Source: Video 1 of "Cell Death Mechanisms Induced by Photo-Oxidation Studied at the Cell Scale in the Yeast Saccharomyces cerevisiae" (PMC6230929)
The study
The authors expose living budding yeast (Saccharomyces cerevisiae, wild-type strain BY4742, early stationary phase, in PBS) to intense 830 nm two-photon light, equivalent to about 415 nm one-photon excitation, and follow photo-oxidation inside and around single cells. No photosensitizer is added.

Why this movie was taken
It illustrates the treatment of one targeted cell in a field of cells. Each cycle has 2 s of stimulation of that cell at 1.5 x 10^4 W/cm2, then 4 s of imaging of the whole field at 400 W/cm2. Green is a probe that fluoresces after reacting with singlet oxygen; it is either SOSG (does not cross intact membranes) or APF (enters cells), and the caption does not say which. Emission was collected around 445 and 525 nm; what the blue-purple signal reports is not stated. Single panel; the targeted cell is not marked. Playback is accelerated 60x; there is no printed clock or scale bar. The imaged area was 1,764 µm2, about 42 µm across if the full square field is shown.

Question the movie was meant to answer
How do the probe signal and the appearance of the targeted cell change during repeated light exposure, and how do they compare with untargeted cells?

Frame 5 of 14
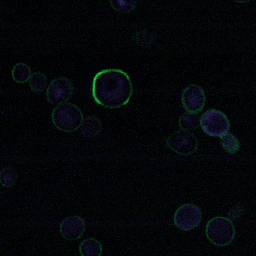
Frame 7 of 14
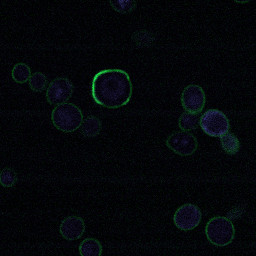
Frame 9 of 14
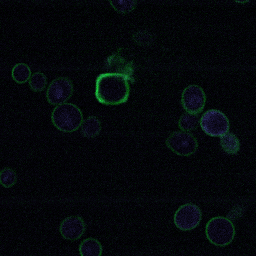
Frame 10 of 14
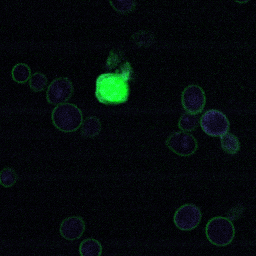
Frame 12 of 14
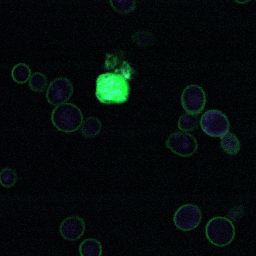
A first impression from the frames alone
The wall fails beside the edge of the lit region, not where surface oxidation is strongest, and the site shows itself one frame earlier. Seen: through frame 7 the strongest rim signal is on the opposite side of the cell. In frame 8 the future breach corner bulges and its rim dims, and in frame 9 the plume emerges there. Inference: rupture may depend on a mechanical mismatch between softened and unsoftened wall, on corner stress, or on a pre-existing weak site such as a bud scar, rather than on peak oxidation. The dimming could be wall thinning that dilutes bound probe, loss of membrane contact, or bleaching. If general, local rim dimming with bulging would be an optical warning of lysis.

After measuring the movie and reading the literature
Yeast cell bulges and dims where it bursts
In one light-treated yeast cell, the patch of surface that burst had bulged slowly over several earlier frames and lost about a quarter of its probe signal just before bursting, while another part of the surface had about three times as much signal and held.

A yeast cell is a pressurised bag inside a stiff wall, so the place where it bursts says something about where its surface is weakest. This report rests on one rupture in one cell. No repeat movie, scar stain, wall stain or z-stack exists, so the cause is untested.

What is seen is clear. The cell bursts at upper right, about 41-48 degrees, while the probe is brightest at 132-150 degrees in all frames from 2 to 8. The first reader's 'opposite side' is too strong, but the mismatch is real. The future breach moves outward from 18.9 to 20.4 pixels across frames 3-8, while the whole rim moves by 0.3. Its signal falls to 0.76 of its frame 3 value as other lit arcs reach a median of 1.34. So the bulge builds over several frames and only the clear dimming is confined to the last. Registration and saturation checks do not explain it.

I then asked how specific the sign is. Of 126 sectors in seven cells, only the one that broke had both a bulge of at least 0.8 pixel and a net loss of signal since frame 3. Those limits were set afterwards, so this is description, not prediction. Each sign alone is weak. Three other target sectors and five in unbroken neighbours moved as far, the neighbours all toward the lower left as in a slight drift, and one-step dimming is common in dim neighbour rims.

The first reader's preferred causes are weaker. The breach is within a lit arc and about 0.8 micrometres from one sharp edge, but other sharp edges held, and the light box is inferred. A bud scar is possible and unseen. My best reading is that a lit wall patch yielded under turgor, with thinning or tilt lowering the signal. Probe brightness may also not map real damage.

The paper reports the burst, the shrinkage and rupture at a small targeted spot, and blames wall relaxation after the membrane leaks. Every figure was opened, including Fig. 4, which concerns time and energy only. Two of three other whole-cell targets in stills expel away from the brightest rim, so the mismatch is not unusual; none shows a resolvable precursor. Bulging before lysis at a wall defect is already known in bacteria. What remains is a modest new case in one yeast cell. Many cells with a scar stain and a shifted light box would decide.

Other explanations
1. Mismatch at the edge of the lit region causes the break, about 15-20%. For: breach centre roughly 15 deg (0.8 um) from a sharp edge near 31-33 deg. Against: it is well inside a lit arc; sharp edges near 235, 308 and 330 deg did not break. 1 of about 4 sharp edges is near the breach, and the box is inferred from signal, not drawn on this movie.
2. Pre-existing weak site such as a bud or birth scar, about 30%; compatible with wall yielding. No scar stain and none visible, so untested.
3. Local out-of-plane tilt of the bulging patch causes the dimming, about 20-25%. For: rim width there rises slightly, 0.98 to 1.08 px. Untestable without z-sections. General defocus is excluded by other arcs and neighbours.
4. Local membrane leak already in frame 8, about 15%. Against: interior green stays low, 9.5 in frame 8 and 7.2 in frame 9, then about 255 in frame 10.
5. Bleaching, under 5%: brighter arcs keep gaining.
6. Probe brightness does not map true damage, about 35%. This bears on 'not where oxidation is strongest', not on the pixels.
7. Drift, splice or saturation produces the breach-site effect, under 3%. A small drift does affect lower-left sectors of several cells.
Percentages overlap because several can hold together.

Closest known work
Nearest for the event: PMC6230929 (source, opened): same burst and shrinkage, and burst at a targeted spot.
Nearest for the sequence: PMC8372035 (opened in passages): E. coli under beta-lactams; a bulge at a wall defect precedes lysis. Differs in organism, cause and absence of an oxidation probe.
PMC13564130 (opened in passages): laser-made wall and membrane damage in budding yeast, with immediate lysis when too strong; studies repair.
PMC10002279 (opened in passages): fission yeast short of wall glucan lyse at poles or septum; no light treatment.
PMC3565739 (not opened, abstract opening): theory of membrane protrusion through a wall hole.
PMC2894943 (not opened, abstract opening): wall integrity near yeast bud sites.
Left as new: in one wholly targeted yeast cell, a multi-frame bulge and a last-frame local dimming at a patch that was not the brightest.

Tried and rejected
Rejected as causes of the breach-site effect: general drift and defocus, saturation, bleaching and rigid cell shift. Dropped as support: squareness after bursting as proof of permanent wall deformation (frame 9/3 radius ratios are mostly 0.76-0.86 in lit and unlit arcs alike); correlation of early signal with outward movement (not significant after corrections, a check, and lower-left movement is shared by neighbours); dimming alone as a warning (frequent in dim neighbour rims). First polar script failed and was replaced by a check. Searches for a yeast report of a bulge or dimming before photo-oxidative lysis found none.

